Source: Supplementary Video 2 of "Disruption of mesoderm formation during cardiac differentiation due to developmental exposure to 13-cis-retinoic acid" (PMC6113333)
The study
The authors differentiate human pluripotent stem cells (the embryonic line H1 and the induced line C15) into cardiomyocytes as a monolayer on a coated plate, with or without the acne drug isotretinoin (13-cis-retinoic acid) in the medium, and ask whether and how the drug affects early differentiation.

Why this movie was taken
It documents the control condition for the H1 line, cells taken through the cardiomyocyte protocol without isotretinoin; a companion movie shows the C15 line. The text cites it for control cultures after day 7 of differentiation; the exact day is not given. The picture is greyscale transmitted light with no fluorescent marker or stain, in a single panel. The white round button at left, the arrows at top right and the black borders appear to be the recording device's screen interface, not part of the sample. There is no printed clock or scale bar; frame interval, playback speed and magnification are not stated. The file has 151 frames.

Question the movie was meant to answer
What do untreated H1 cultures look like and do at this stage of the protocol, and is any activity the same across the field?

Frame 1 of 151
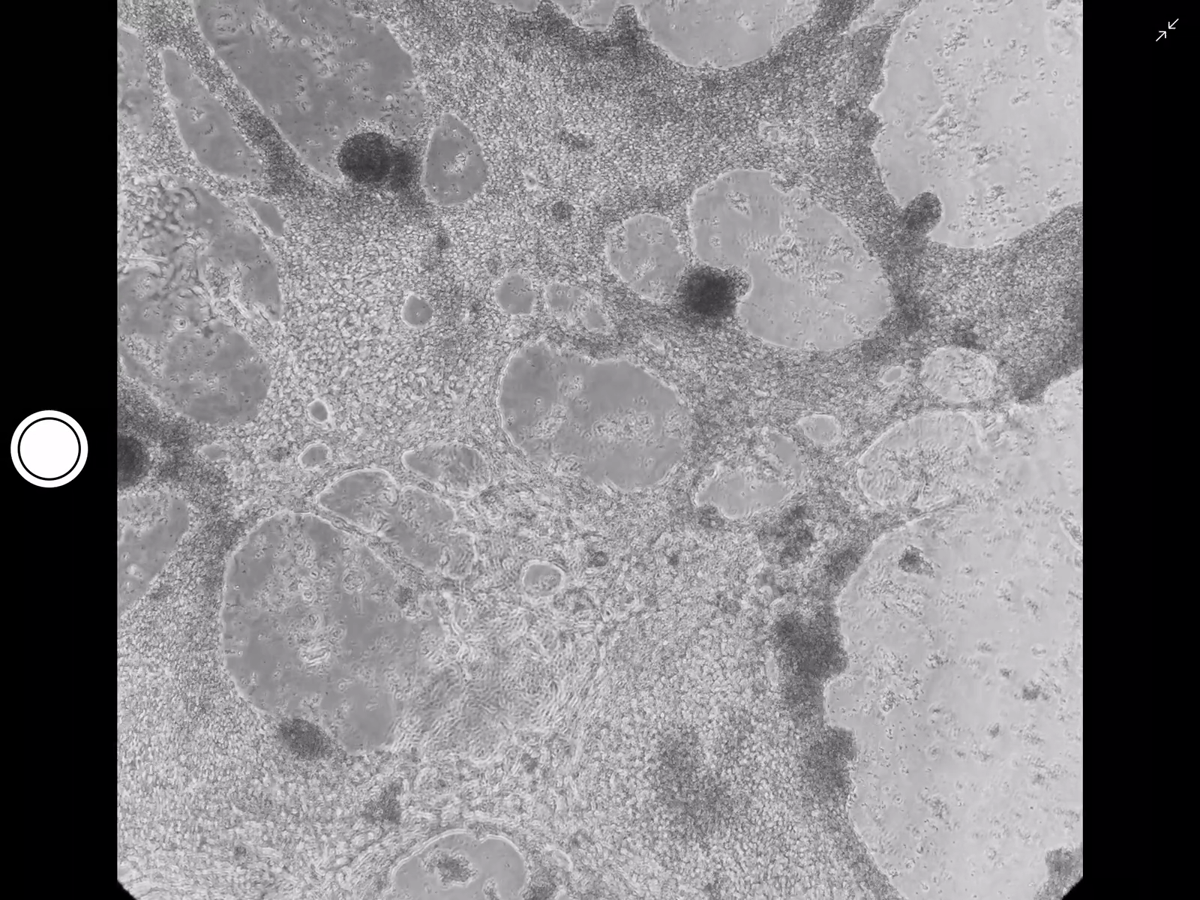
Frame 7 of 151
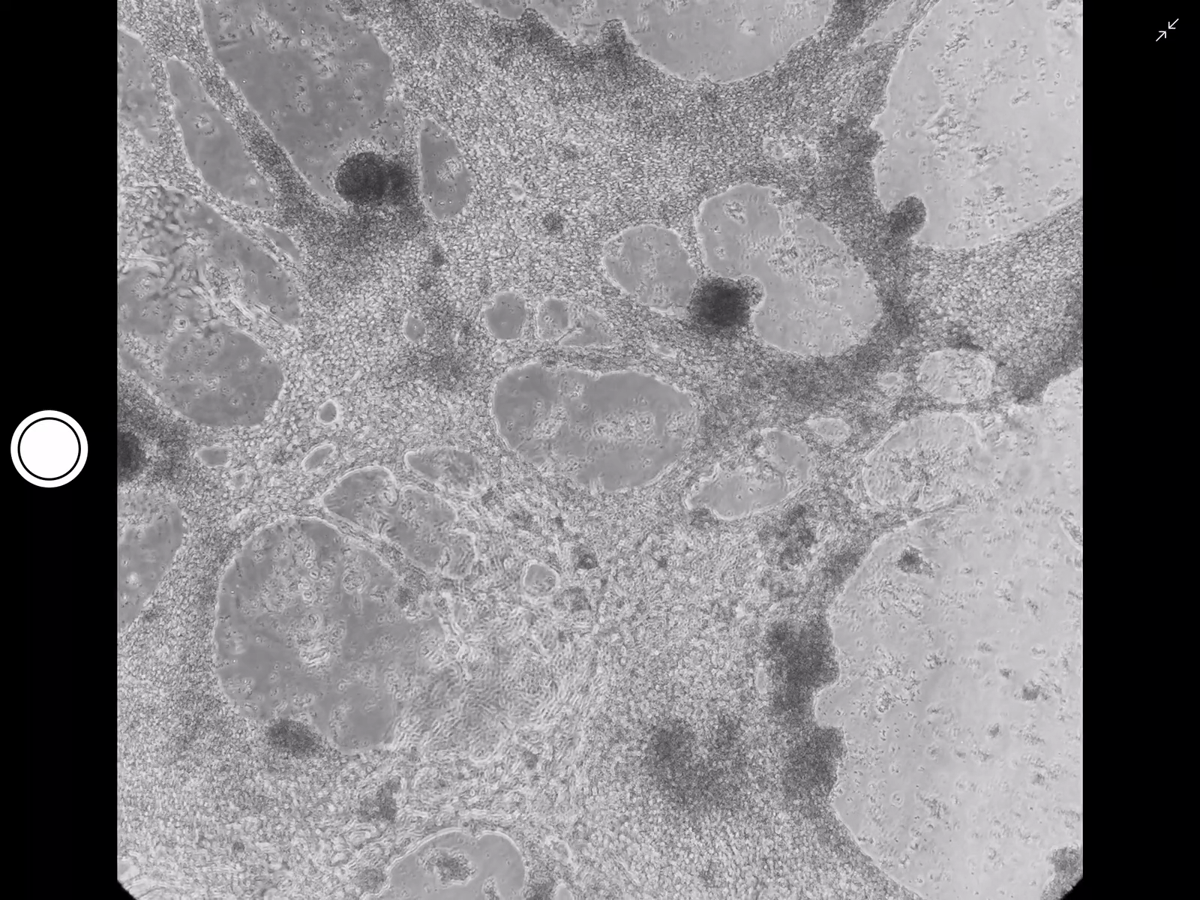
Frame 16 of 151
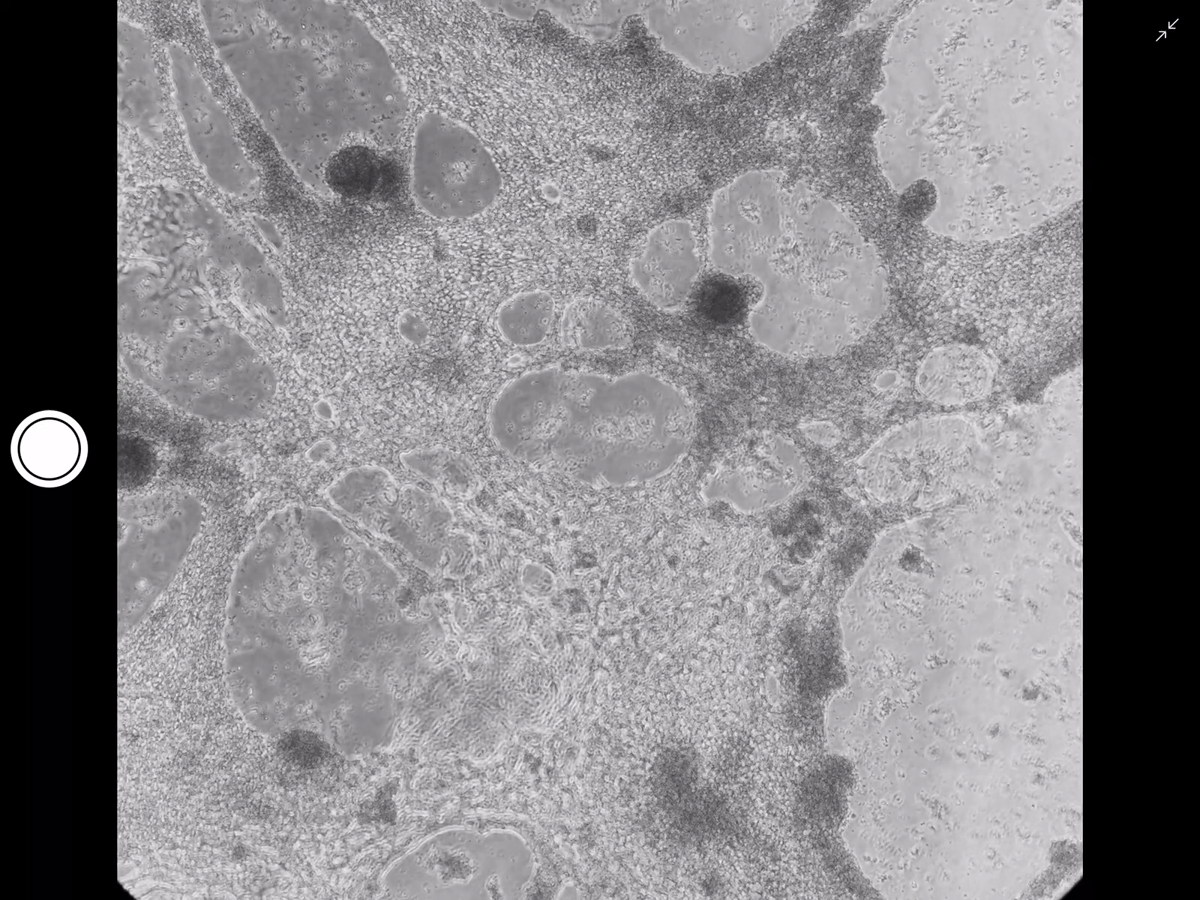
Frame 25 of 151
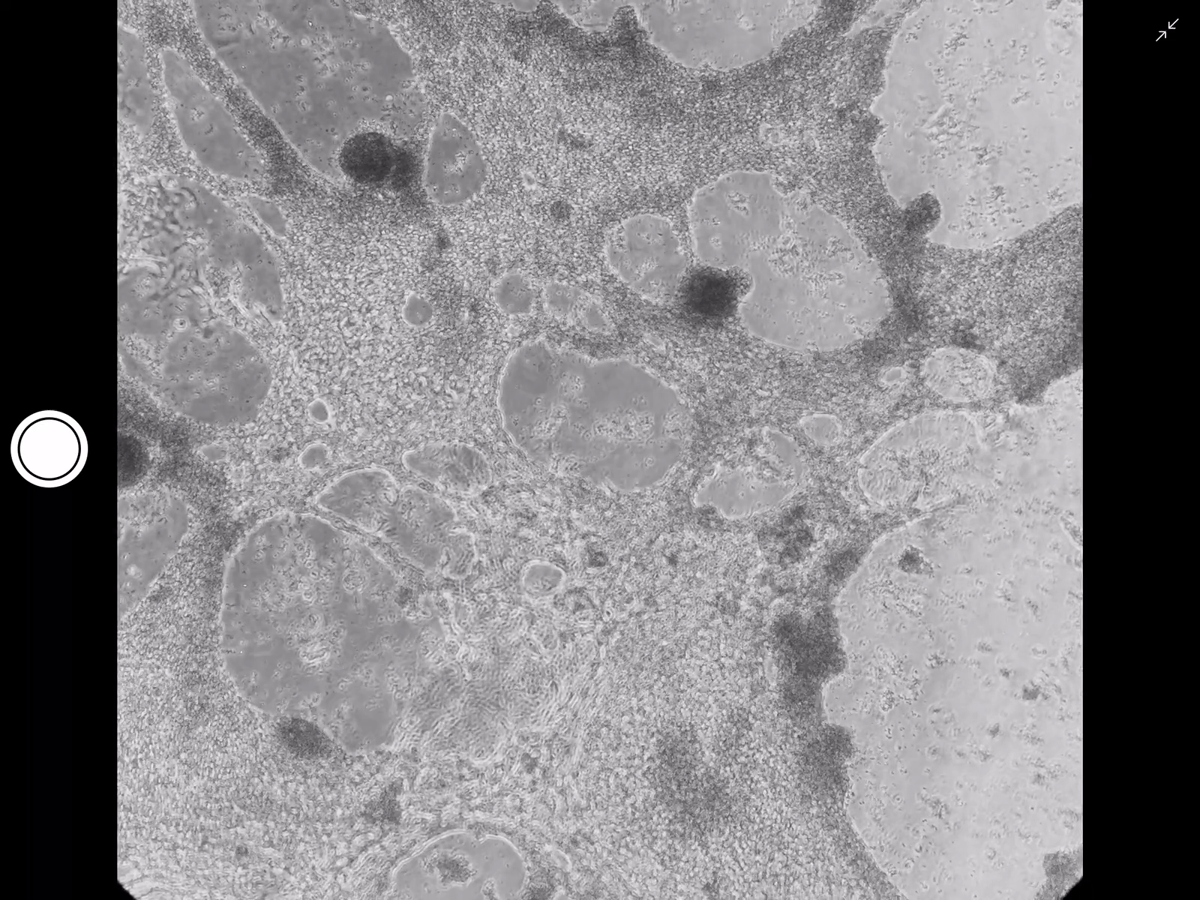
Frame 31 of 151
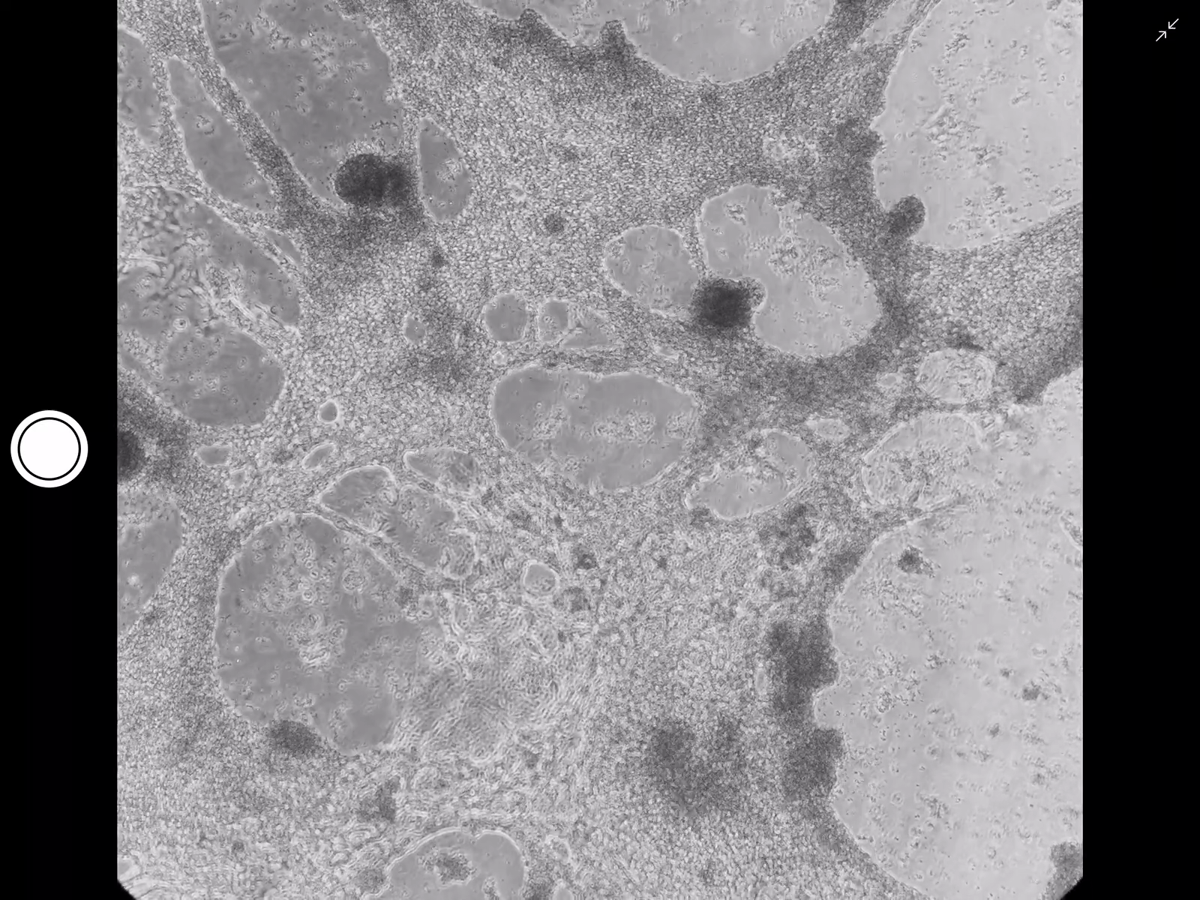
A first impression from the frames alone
The field may hold nearly two successive contraction waves at once. Seen: the right-hand bridge starts to darken at about frames 17, 40, 63, 87, 110 and 134. The left of the middle shortens at about 31, 55, 78, 102, 125 and 149. The left margin thickens later still, at about 62 and 86, with the same phase visible near 40-43, 112-116 and 134-138. Inference: if one impulse runs bridge, then middle-left, then left margin, bridge entry at about 17 pairs with the left margin at about 62. That is about 45 frames, or nearly two 23.4-frame cycles. The notes stop at 'longer than one cycle'. Right and left edges would then look almost synchronous while being about two beats apart. Such a short electrical wavelength would mean unusually slow conduction, a fast driver, or re-entry outside the field. The whole-cycle assignment remains ambiguous because motion gives phase only.

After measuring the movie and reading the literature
Heart-cell sheet carries over two beats at once
In one film of newly beating human heart cells, contraction bands are so closely spaced that two to three share a single microscope view, so opposite sides that look in step appear to be about two beats apart.

The decisive test cannot be run: this is a greyscale film, with no voltage, calcium, pacing or dropped beat. What follows establishes where contraction bands are, not which electrical beat each belongs to.

The first reader proposed that the right and left sides of this beating H1 sheet look nearly synchronous but are about two beats apart. In this one film the spatial part holds. The tissue repeats every 23.40 frames, with beat-interval scatter of at most 0.51 frame. Tracked local shrinkage shows bands moving from the right-hand bridge over the upper middle, down the left centre and along the left margin, with a second arm down the lower middle; several are present at one instant.

Following phase through continuous tissue puts the left margin 46.0 frames, 1.97 cycles, behind the bridge; the whole field spans 2.6 cycles. The reader estimated 45 frames. Six analysis settings give 45.5-46.4. A second route, through the strip above the central gap, agrees. A synthetic travelling wave is recovered as a ramp; standing and two-source patterns give half-cycle jumps.

Some measurements limit this. At loose masks or small windows a few phase breaks appear. Without a mask, gaps create many, and the central 80% of pixels span 1.6 cycles. Brightness supports the map where strong, but fails along the far-left part of the path, unwrapping to 39.6 instead of 67.0 frames.

The cause is inferred. Cells are resolved, so the band spacing is probably about 0.2-1.3 mm, which favours slow conduction. A fast driver is less attractive: drug-pretreated H1 cells have half the period yet span 0.71 cycle. Re-entry inside the field is unlikely, since opposite-signed defects sit in or beside a cell-free gap. Re-entry beyond the right edge is untestable. A locked second source at left is not excluded, and hiPSC layers on rigid plastic can move unevenly despite uniform action potentials.

The multi-cycle span occurs in 1 of 3 evaluable movies and in 0 of the 3 others opened. It should not be generalised to untreated H1 cultures.

The source paper says only that the cells beat. The nearest known result is human heart-cell rings carrying up to three waves. What remains new is more than two contraction cycles in one field of a spontaneous sheet with no circuit in view. Wider calcium or voltage imaging with a scale bar, following one dropped beat, would decide.

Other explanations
1. Separate left source or left-edge entry, phase-locked. Against: phase rises all the way to and then down the left margin, with no minimum or collision line on the measured path. Not excluded without perturbation. About 10%.
2. Passive stretch or recoil mimicking later beats. Against: synthetic standing and two-source cases jump at nodes. Only two simple cases, in one dimension, were simulated. About 5% as main cause; likely as local distortion near gaps.
3. Arrival within one cycle by the shorter strip. Against: the strip reaches middle-left at about 30 frames. The near-synchronous row at phase 10-14 in a check lies at y about 370, inside the cell-free gap at x 501-691, so there it is interpolated. About 5%.
4. Re-entry inside the field. Against: stricter masks leave no phase break in tissue; the two strong defects, (542,354) and (626,450), lie in or at the edge of the central gap with opposite signs. Under 5%.
5. Re-entry or a focus beyond the right edge as the driver: not testable, and compatible with the best explanation.
6. Tracking, splicing or repeated frames. Against: no near-zero frame difference, parameter robustness. Under 3%.

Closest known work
Nearest: PMC7070090 (opened, passages): hiPSC heart-cell rings carry zero to three re-entrant waves, about 2 cm/s with waves against 5.9 cm/s without. Same: several waves coexist in young human heart tissue. Differs: engineered closed rings, calcium imaging; here an open irregular sheet seen by motion, no circuit in view. Two waves round a 3 mm pillar implies roughly 5 mm spacing (my arithmetic), longer than the 0.2-1.3 mm inferred here.
PMC7031392 (opened, passages): model of maximum wave number in such rings; weaker coupling permits more waves.
PMC5940117 (opened, passages): net-shaped hPSC heart cells, beating from day 7, wave-like motion up to 120 um, 0.47 s cycle. Nearest in culture and method; local motion only in the passages read, no phase map or wave count.
PMC5339708 (opened, passages): hESC monolayer conduction about 35 mm/s at day 18, up to 120 mm/s at day 28.
PMC9299844 (opened, passages): uneven motion on rigid plastic despite uniform action potentials; a warning for reading motion as electricity.
PMC7210299 (opened, passages): coupling of differentiating cardiomyocytes; no matching wave count in the passages.
Left as new: more than two contraction cycles in one field of a spontaneously formed sheet with no closed circuit in view.

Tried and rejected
Unmasked phase map for counting: smoothing fills cell-free gaps and makes singularities. Brightness for whole-path unwrapping: too weak at far left, gives 39.6 instead of 67.0 frames. Central-gap rotor: suspected from the singularity pair, not supported by masked tissue. C15 pre-treated movie as a comparison: too little usable strain. Exact speed: no scale or frame interval. Unusually fast driver: not supported, as drug-pretreated H1 has half the period but spans 0.71 cycle, if frame rates are equal. Correction to my first draft: it blamed heavier smoothing for the near-synchronous strip; a check used lighter smoothing, and that row lies inside the gap.

